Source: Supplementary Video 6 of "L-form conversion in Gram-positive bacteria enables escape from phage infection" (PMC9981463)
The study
The authors study how Gram-positive bacteria respond to phages and to phage endolysins, enzymes that cut the peptidoglycan cell wall. They compare ordinary hypotonic medium with osmoprotective medium, which contains a high concentration of succinate, using Listeria monocytogenes and Enterococcus faecalis.

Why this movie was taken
It follows single cells during endolysin treatment, and is the osmoprotective counterpart of a movie made in hypotonic medium. Walled E. faecalis strain Rev cells were mixed with about 1 µM purified Ply007, the endolysin of Enterococcus phage Efs7, and mounted immediately on osmoprotective DM3 agar with cysteine at 30 °C. No phage was added. Single panel, phase contrast: cells look dark on a grey background; there is no fluorescent marker. The printed clock runs from 0.0 to 858 s, about 2.6 s between distinct frames (estimated from the clock; most frames seem to be stored twice). The exact delay between adding enzyme and 0 s is not stated. Scale bar 2 µm.

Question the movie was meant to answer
What happens to the shape and integrity of individual E. faecalis cells during endolysin exposure in osmoprotective conditions, and when?

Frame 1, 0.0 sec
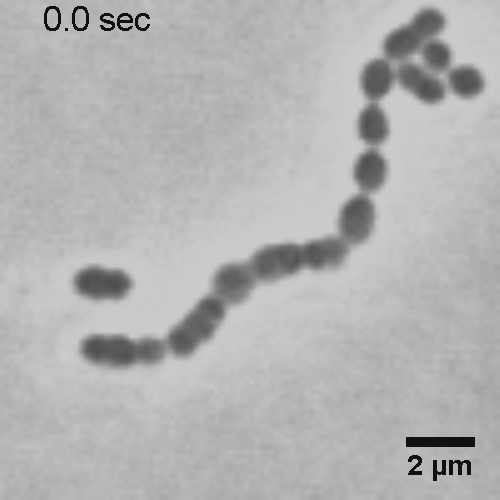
Enterococcus faecalis grows as ovoid cells that divide at midcell and often stay linked in pairs and chains. Each cell's shape is held by its wall, a cross-linked peptidoglycan mesh that restrains a membrane pushed outward by turgor. Ply007 cuts that mesh from outside. In dilute medium, a breached wall typically lets the membrane bulge out and burst. Here the concentrated succinate should lower the osmotic difference across the membrane, so the experiment asks whether a cell can lose its wall's restraint yet stay intact, probably by rounding into or escaping as a wall-deficient sphere.

At clock zero the cells still look largely walled. Most of the chain consists of ovoids about 1 µm across, narrowed at the junctions between sister cells, and several are doublets caught partway through division. They are phase-dark, so they retain dense cytoplasm, and no cell has visibly extruded a protoplast or faded to a ghost. The cells are not uniform, though: one mid-chain cell is rounder and paler than its neighbours, and a small cell near the chain's free end is also pale. These may be early wall damage, since enzyme contact began before the clock, but natural variation or slight defocus could explain them equally well.

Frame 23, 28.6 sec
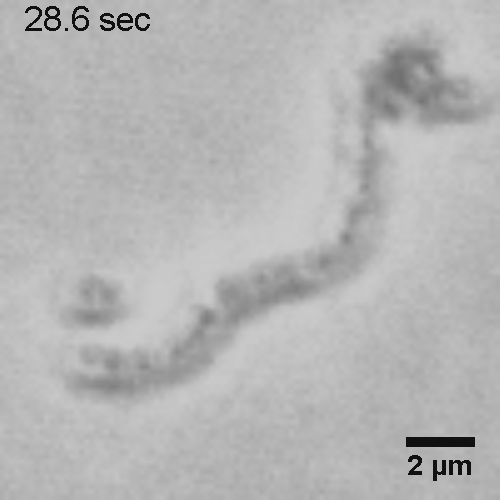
The enterococci keep their walled form through 23.4 s: the ovoids remain phase-dark, the constrictions between sisters persist, and no cell sheds a sphere or fades. The first sign of a breach comes at 26.0 s, when the free doublet, smooth-sided 2.6 s earlier, carries a thin stub a few hundred nanometres wide on its flank. This is probably membrane and cytoplasm pushed through a local cut in the wall, though attached debris is possible. The uppermost cell and the cell at the top of the straight stretch also have notched, broader outlines then, but local blur hides when those began.

The smeared, pale chain at 28.6 s is not lysis, because every cell blurs at once and a similar blur at 20.8 s had cleared by 23.4 s.

The round mid-chain cell I flagged as possibly damaged looks darker and more oval once in focus, so its pallor was probably mostly optical. The small cell near the chain's end stays paler than its neighbours, but it does not change progressively through 26.0 s. Enough cross-links apparently remain to hold most shapes, while succinate should lower the outward push on weakened spots. Slow enzyme access would look the same.

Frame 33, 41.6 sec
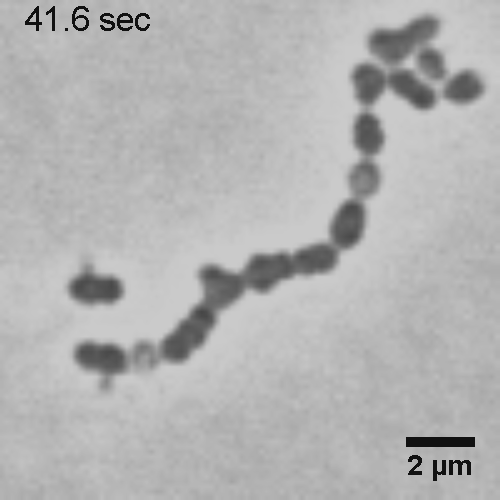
Ply007 now breaches several enterococci, and they respond in two ways: some push dense cytoplasm out, others lose it. The clearest extrusion is at the round mid-chain cell. A dark lobe stands on its flank by 33.8 s and lengthens through 41.6 s, making a branch in the chain, so cytoplasm is probably moving through a hole in the wall while the membrane holds. The free doublet keeps its stub, and a similar one is distinct on the doublet at the chain's end by 39.0 s. Lowered turgor in succinate would make these protrusions slow rather than explosive.

Two other cells lose contents. The small pale cell was intact, if pale, at 26.0 s; by 36.4 s it is a hollow ring, while the doublet beside it stays dense. A cell in the straight upper stretch was as dark as its neighbours at 26.0 s, but it is paler by 36.4 s and fades further by 41.6 s as they darken, leaving a dark rim around a lighter interior. Both patterns suggest cytoplasm leaking through a membrane that failed at the breach. The blur hides the exact start of each event. No cell has become a free sphere.

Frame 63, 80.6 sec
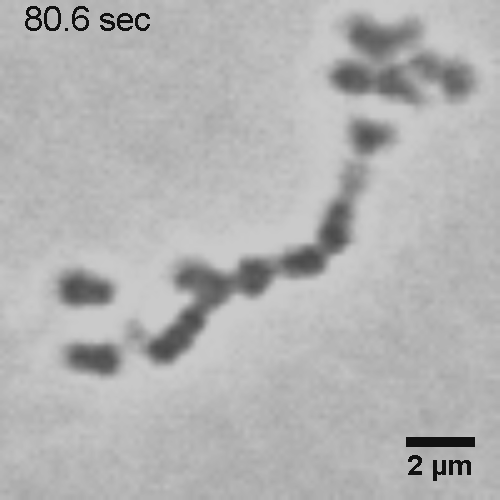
More enterococci are pushing their contents out through one side of the wall without bursting. The branch cell's lobe keeps extending and begins to curve. In the straight stretch, the dark cell just above the pale one begins to bulge on one flank at 46.8 s; by 62.4 s the bulge is a distinct lobe, making the cell roughly triangular. Both lobes stay phase-dark while the original bodies narrow, so dense cytoplasm is probably moving through local breaches cut by Ply007. Succinate probably keeps turgor low enough for the membrane to hold.

The doublets' stubs shorten, and by about 62 s each has given way to a bulge at the same spot. The sister carrying the bulge then swells in the free doublet. That supports reading the stubs as membrane and cytoplasm at a breach rather than debris.

The triangular cell also separates from its upper neighbour, which turns from tapered to a sideways oval, consistent with release from its own wall as well as loss of the link between sisters. The pale cell fades further while nearby cells stay dark, supporting leakage, although worsening focus exaggerates it. No free sphere has formed.

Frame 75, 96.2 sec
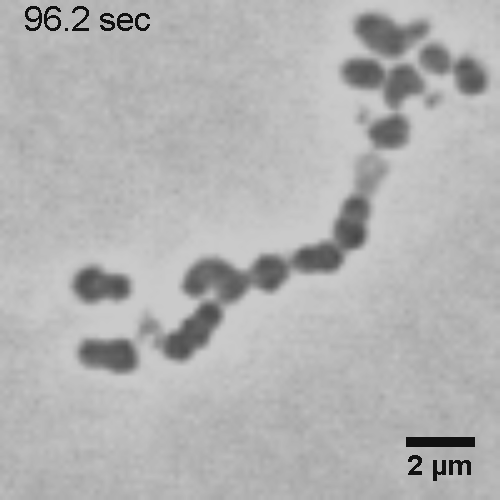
The enterococci that pushed out lobes are now drawing the rest of their cytoplasm after them and staying intact. The triangular cell of the straight stretch becomes a compact, phase-dark oval, with a faint fragment beside its original flank. A cell in the upper cluster likewise draws in its tapered tail, and a pale scrap lies near where the tail had pointed. These scraps are probably emptied wall left behind as the protoplast moves out and rounds up, although debris cannot be excluded.

At the branch cell, the long side lobe curves into a dark arch and the connection to the three-lobed segment below thins away, consistent with Ply007 cutting the wall that links them. The free doublet becomes clearly unequal, its breached half larger than its sister. Dense content and smooth outlines suggest the membranes are holding in succinate. The pale cell remains a faint ghost, so protection is not universal.

The switch to sharp focus at 96.2 s exaggerates the apparent suddenness of these changes. No fully free sphere is certain yet.

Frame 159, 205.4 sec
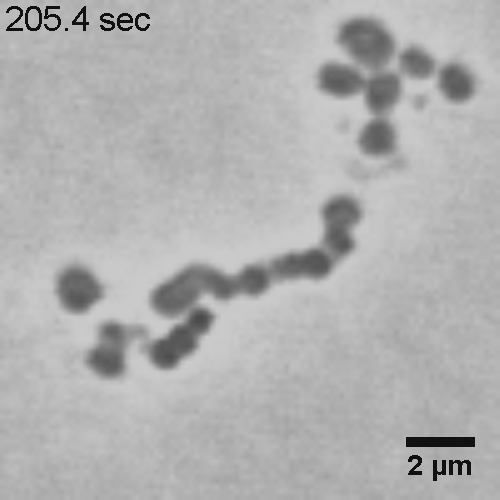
The enterococci are now leaving their wall-imposed shape and rounding up, mostly without losing dense cytoplasm. In the free doublet, the larger half swells steadily as the smaller shrinks to a point, leaving a nearly spherical body about 1.3 µm wide. Cytoplasm is probably draining through an incomplete septum or out of a wall remnant into an expanding protoplast. The uppermost cell similarly absorbs its side lobe by 169.0 s, and the arch's outer limb thickens as its inner limb thins.

Release can also be abrupt: the lower doublet holds its elongated form at 150.8 s, but by 169.0 s it has shortened and carries a dark side lobe, consistent with Ply007 weakening the wall until one spot yields. In the straight stretch, the doublet's upper sister swells into a cap while its partner narrows.

The pale cell collapses to thin wisps by 132.6 s, strengthening the lysis reading. The three-lobed lower segment still looks walled, so timing varies between cells.

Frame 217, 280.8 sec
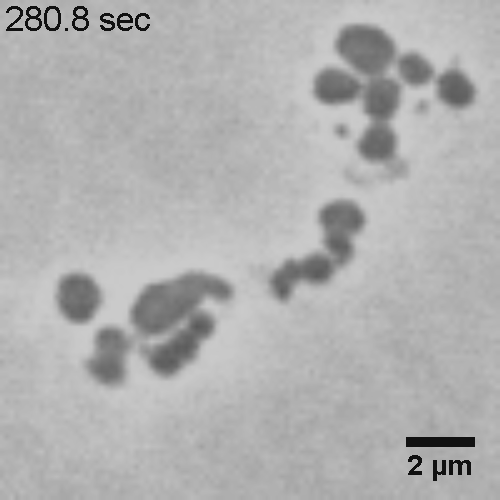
One enterococcus now empties into its neighbour, while the other bodies expand intact. The round cell between the arch and the straight-stretch doublet has been shrinking and is joined to the arch's inner limb. By 247.0 s it is a small knob, at 249.6 s only a tapering tip continuous with the arch, and by 252.2 s the tip has been drawn in, leaving a gap and a faint wisp. The dense area of the arch and this cell together stays near 2.9 µm² throughout. That argues against lysis, which would have removed the cell's share, and favours cytoplasm draining into the arch. The two cells probably shared an opening at their old junction, or their exposed membranes fused there; the frames cannot tell which.

The arch's outer limb broadens from about 1 to 1.5 µm and becomes paler, while its inner limb persists as a hooked tail. Much of this growth is transferred cytoplasm, with some spreading or dilution likely too. The straight-stretch cap, the uppermost cell and the lower doublet's upper lobe also enlarge.

By 280.8 s, the newly exposed end cell bends into a downward lobe, suggesting a fresh breach. The free sphere is stable, and the three-lobed segment still keeps its constrictions.

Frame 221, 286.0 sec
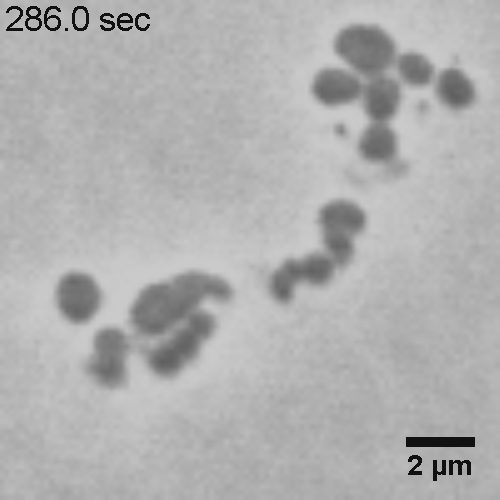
The enterococci do not visibly change over these 5 seconds: no cell lyses, extrudes a new lobe or separates. The merged outlines at 283.4 s are defocus, not fusion, because the separate cells and their junctions return at 286.0 s.

The stability still tells us something. The swollen arch body keeps its hooked tail, and the free sphere and the straight-stretch cap stay smooth and phase-dark, so their membranes are holding in cytoplasm even where the wall no longer sets the shape. Expansion of these bodies is therefore slow on a scale of seconds, as expected if succinate leaves only a modest osmotic drive, unlike the last stage of the earlier drainage into the arch, which took a few seconds.

The end cell's downward lobe survives the focus shift, so its bend is real, but it has not clearly grown, and a breach there remains a guess. The three-lobed segment keeps its constrictions; the slight paling of its upper lobe is within focus variation.

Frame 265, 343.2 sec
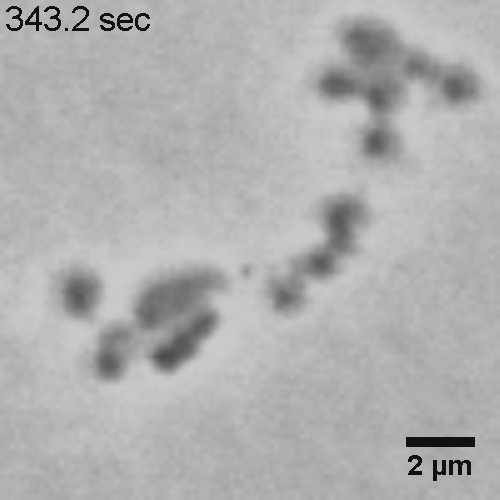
An end cell now completes an intact escape: the enterococcus exposed when its neighbour drained away pushes nearly all its dense cytoplasm through one side of its wall and rounds into a sphere. Its downward lobe grows steadily from 286.0 s while the original body shrinks to a thin neck that is still joined at 314.6 s. The last step is quick: by 317.2 s a smooth, phase-dark sphere about 0.9 µm wide sits apart, leaving only a small, fading stub on the next cell, probably emptied wall. This supports the breach I had treated as a guess. Slow transfer over roughly 30 seconds suggests residual turgor squeezing the protoplast through a narrow Ply007-cut opening, with succinate limiting the push. The sudden rounding suggests that the neck then broke or slipped free and the membrane stayed continuous or resealed.

The arch keeps its hooked tail and barely changes, perhaps because remaining wall still grips it, and the three-lobed segment keeps its constrictions through 332.8 s. The blurred outlines at 343.2 s are defocus, so they do not show lysis.

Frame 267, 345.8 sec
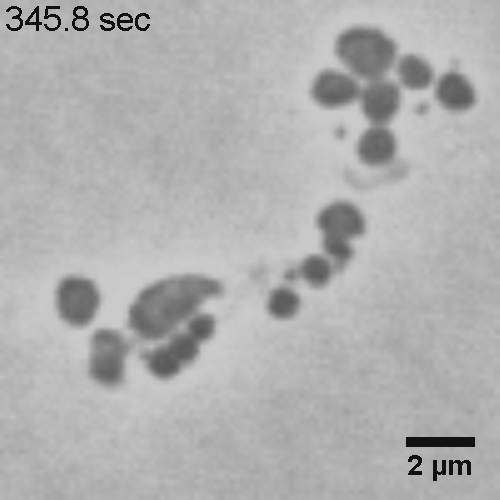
The enterococci do not visibly change over these 2.6 seconds. The return of focus shows that every dense body present before the blur is still intact, so no cell lysed behind it. The escaped sphere at the chain's end stays round, smooth and phase-dark beside its small, faint stub, suggesting that its membrane is continuous and retains cytoplasm without an enclosing wall-shaped outline.

The sharper view separates two kinds of remains. Below the upper cluster, where the pale cell was lost, a thin, pale crescent persists without dense content, probably leftover wall or membrane from that lysed cell. If it is wall, Ply007 has opened the mesh without dissolving it completely. The straight-stretch cap, by contrast, is still joined to a narrow, dark partner, so its escape looks incomplete.

The arch keeps its hooked tail and the three-lobed segment its constrictions, so wall loss remains uneven between neighbours in the same enzyme.

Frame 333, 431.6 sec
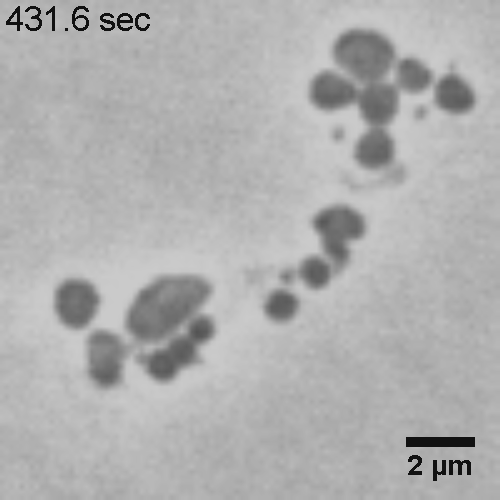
The arch-shaped enterococcus is slowly losing its last wall-imposed feature: its hooked tail shortens and broadens by 390 s, leaving a blunt, smooth oval by 431.6 s. The tail's cytoplasm has probably drawn back into the main body as Ply007 cut the remaining wall gripping it, letting membrane tension and residual turgor round the protoplast. The body remains intact, with no abrupt loss of contents.

The straight-stretch cap broadens toward one side while its joined partner becomes thinner, consistent with cytoplasm still moving between them. In the lower doublet, the side lobe pushed out earlier now forms the paler upper half and the rest of the original cells the darker lower half; the notch between them fills in, suggesting that the neck of the breach is widening.

The three-lobed segment may be yielding at last: its middle cell carries a small pointed projection on the flank away from the arch, hinted at by 390 s and distinct at 431.6 s. This could be an early extrusion or a loosened wall fragment. The spheres and upper cluster barely change, and no cell lyses, so succinate still appears to protect the exposed membranes.

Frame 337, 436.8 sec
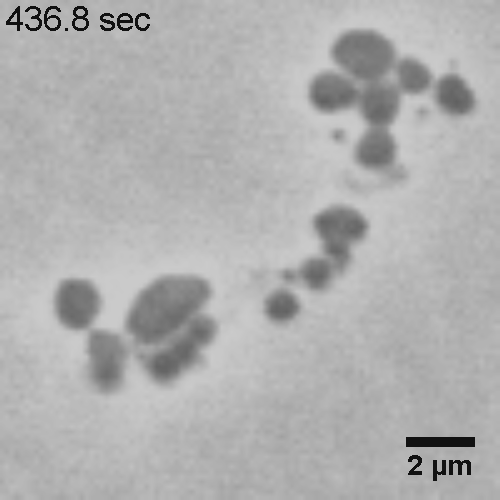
The enterococci do not visibly change over these 5 seconds: no cell lyses, extrudes a new lobe or separates, and every dense body returns after the blur at 434.2 s. The swollen arch body, the straight-stretch cap and the escaped spheres therefore still hold their cytoplasm, consistent with membranes that remain sealed in succinate as Ply007 goes on weakening the wall.

The three-lobed segment has not burst or fused. Its lobes stay distinct at 434.2 s and only blend as that area defocuses at 436.8 s, when the arch body is sharp. The enlarged protoplast and its smaller, more walled neighbours probably have their midplanes at different heights, as expected if the protoplast has swollen in depth as well as width.

The segment's pointed projection does not grow, so extrusion there remains unproven. In the lower doublet, the contrast between the pale extruded half and the dark original half is strong at 434.2 s and weak at 436.8 s. It follows focus over seconds, so the two halves probably differ in height or thickness, and it need not mark a septum.

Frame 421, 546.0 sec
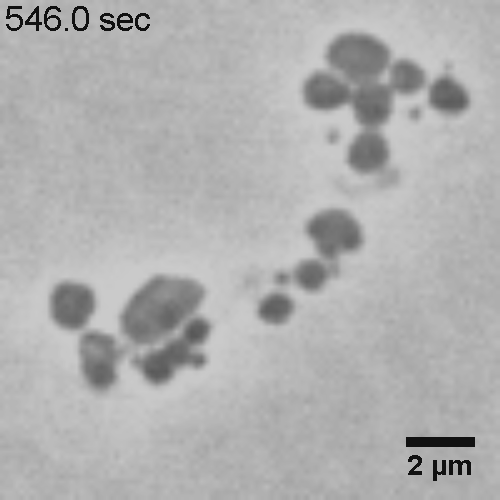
The straight-stretch enterococcus is nearly finishing its slow escape: the narrow, dark partner shortens and thins while the cap broadens, and by 546.0 s only a short lobe remains beneath the cap. A faint remnant is left beside the next sphere. The simplest reading is cytoplasm draining through a still-open connection into the expanding protoplast, with Ply007 having freed it from a wall that stays behind as the pale scrap. The transfer takes well over a minute and loses no visible content, as expected with succinate keeping the driving pressure low.

The three-lobed segment is now giving way too. Its projection is still a thin point at 494 s, then thickens into a small, dark knob by about 525 s and persists, while the middle cell behind it begins to narrow and pale. That favours extrusion through a narrow breach over a loose wall flap. Its upper lobe also rounds into a nearly separate body.

The lower doublet's extruded upper half pales while its lower pole stays dark, possibly from dilution as it swells, but sharper focus also reveals internal contrast in the arch body. No cell lyses.

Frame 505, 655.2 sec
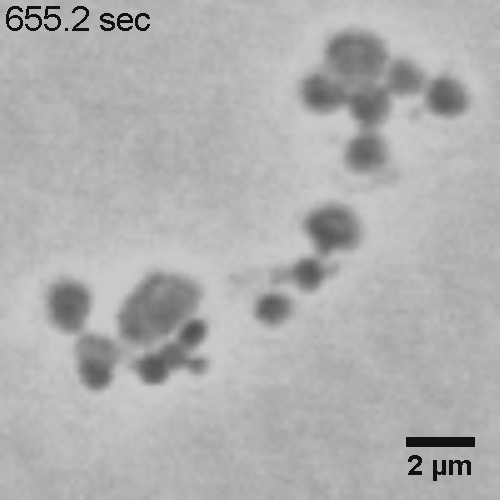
Most enterococci have settled into a slow phase: over these 109 seconds no cell lyses and no new body escapes. The spheres and upper cluster keep their dense cytoplasm, so exposed membranes still hold minutes after losing the wall's restraint, as expected if succinate leaves little osmotic drive. The softer, paler outlines in the upper cluster at 655.2 s are defocus.

The three-lobed segment is the exception. Its knob, on a thin neck, grows from about 0.16 to 0.21 µm² by 624 s while the middle cell behind it thins and pales, so cytoplasm is probably still squeezing out through a narrow Ply007-cut opening. Its apparent shrinkage afterwards comes with defocus.

The straight-stretch cap still keeps its short lower lobe, so I was too quick to call its escape nearly finished. Transfer has slowed or stalled, perhaps because pressure has equalized or residual wall grips the lobe.

The lower doublet's pale upper half and dark, rounder lower pole become more distinct. The upper half is the lobe extruded earlier, so the contrast may mean a swollen, more dilute protoplast beside cytoplasm still gripped by wall, but differing height or thickness could produce it too.

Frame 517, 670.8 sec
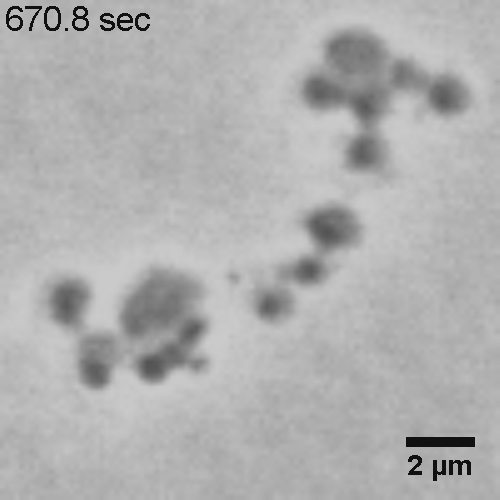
The enterococci do not visibly change over these 16 seconds: no cell lyses, extrudes a new lobe or separates. The gradual softening of the arch body and upper cluster, and the paler rim of the escaped end sphere, develop together across unrelated cells, so they reflect focus drift rather than membrane failure or leakage.

The swollen protoplasts therefore still hold their cytoplasm more than ten minutes into the recording, as expected if succinate has brought them close to osmotic balance. The contrast between the lower doublet's pale upper half and dark lower pole sharpens as its neighbours blur, so the two halves probably lie at different heights; it does not show that they are sealed from each other. The three-lobed segment retains its junctions and small knob. The knob looks smaller and paler as focus drifts, so whether cytoplasm is still moving into it cannot be judged here.

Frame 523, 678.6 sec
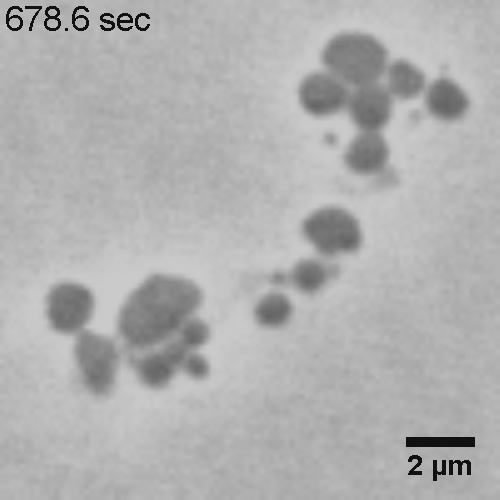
The enterococci lose no cells and release no new body over these 8 seconds, but sharper focus at 673.4 and 678.6 s shows how far wall loss has gone. Nearly all the dense bodies are smooth and rounded, with faint scraps beside several of them. These are probably wall remnants, so Ply007 seems to have opened the walls rather than dissolved them completely, while the membranes still hold cytoplasm in succinate.

The lower doublet now looks like one tapered body of fairly even density. Its pale-dark contrast therefore depends strongly on the focal plane and does not by itself show separate compartments.

The three-lobed segment's knob is a compact, dark bud about 0.6 µm wide, and the middle cell behind it is thin and paler. That pattern favours cytoplasm having passed from this cell into the bud. The bud is larger than when last in focus, about 40 seconds ago, so transfer has probably continued, but its enlargement appears with the refocusing and growth within this interval is not shown.

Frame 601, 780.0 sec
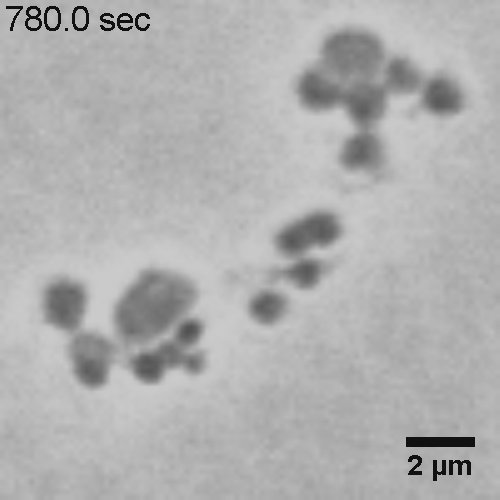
The straight-stretch enterococcus abruptly remodels without losing its dense contents. Its cap keeps the notched underside through 730.6 s, begins to stretch at 733.2 s, and by 741.0 s is a slanted, two-lobed body about 2 µm long; that form then holds. The lobe on the upper-cluster side withdraws as the opposite end extends, while the projected area stays near 1.6 µm², so this is a redistribution over about 10 seconds, not swelling or leakage. Ply007 probably cut a last wall attachment, letting the membrane recoil and cytoplasm shift. Rotation of two joined bodies could look similar, and the narrow waist does not show division. I suggested its transfer had stalled; its shape, at least, was not final.

The other bodies remain intact, consistent with succinate protection. The pale crescent below the upper cluster persists through 764.4 s, supporting durable wall or membrane remains. The lower doublet's pale upper half and dark pole return with the changed focus, so the cause of that contrast stays open. The three-lobed segment's bud enlarges little if at all, and its paling at 780.0 s coincides with general defocus.

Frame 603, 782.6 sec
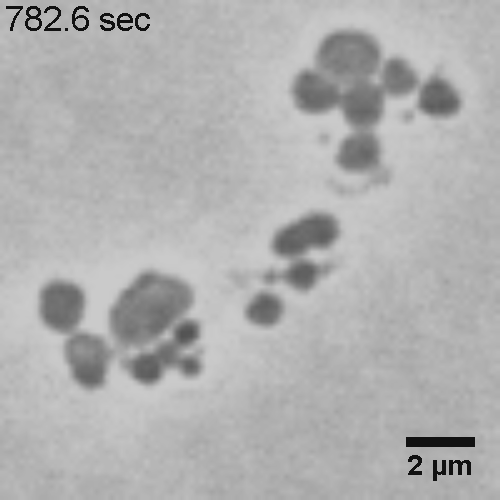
The enterococci do not visibly change over these 2.6 seconds: no cell lyses, extrudes or separates. Focus returns, and every dense body is still present with a smooth, sharp edge, so the membranes are still holding cytoplasm in succinate about 13 minutes into the recording. The three-lobed segment's bud is compact and dark again, which confirms that its paling was defocus rather than leakage. The remodelled straight-stretch body keeps its two lobes and notched underside, so that shape is stable for now.

The sharper view also shows what the cells have left behind. The thin crescent below the upper cluster persists with a small granule at one end, and faint scraps flank the small sphere beneath the two-lobed body. These are probably opened wall or membrane remains, consistent with Ply007 cutting the mesh without fully dissolving it. Touching cells in the upper cluster keep separate outlines, so contact between exposed membranes has not produced visible fusion.

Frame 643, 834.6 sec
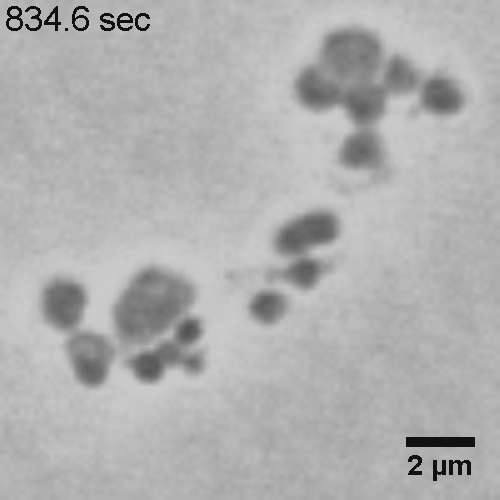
The enterococci have reached a plateau: over these 52 seconds no cell lyses, pushes out a new body or enlarges beyond measurement scatter. The arch body, the escaped spheres and the upper cluster keep their sizes and dense contents through 826.8 s. The softer edges and paler bud at 834.6 s arrive together across unrelated cells, so they reflect defocus rather than leakage. Such stability suggests that most protoplasts are near osmotic balance in succinate, and that further cutting by Ply007 now has little effect because most bodies no longer depend on the wall for support.

The straight-stretch body holds its slanted two-lobed form, although its underside notch looks slightly shallower. Membrane tension may be smoothing it, but the change is too small to separate from focus.

The lower doublet keeps its pale upper half, the lobe extruded earlier, and its dark, rounded lower pole. The lobe may be more dilute, but overlap, height or thickness could also produce the contrast, so separate compartments are not shown.

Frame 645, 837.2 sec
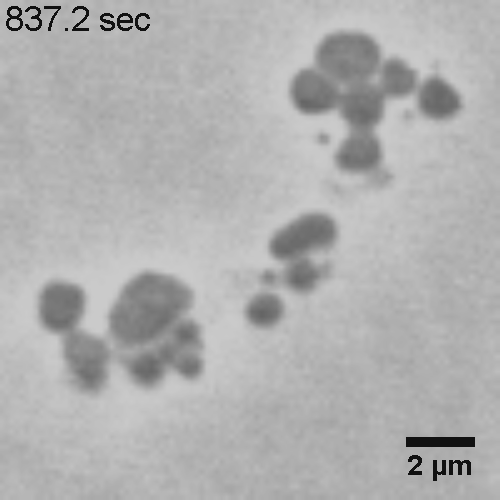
The enterococci do not visibly change over these 2.6 seconds: no cell lyses, extrudes or separates, and the differences follow a shift in focal plane. The arch body, upper cluster and end sphere regain smooth, sharp edges, so their membranes still hold cytoplasm in succinate.

In the three-lobed segment, the bud and the lobes behind it all soften, and the gaps between them close. No lobe is lost, so this blending is optical rather than fusion. As before, the small segment and the large arch body come into focus at different planes, consistent with a taller, swollen protoplast beside thinner neighbours.

Small granules stand out beside the upper cluster and next to the small sphere below the two-lobed body. They may be wall scraps or tiny membrane vesicles, but their sudden clarity does not show new shedding.

The lower doublet's pale-dark contrast weakens here, so it again follows focus and two compartments remain unproven. The two-lobed body's waist also looks smoother, without demonstrable reshaping.

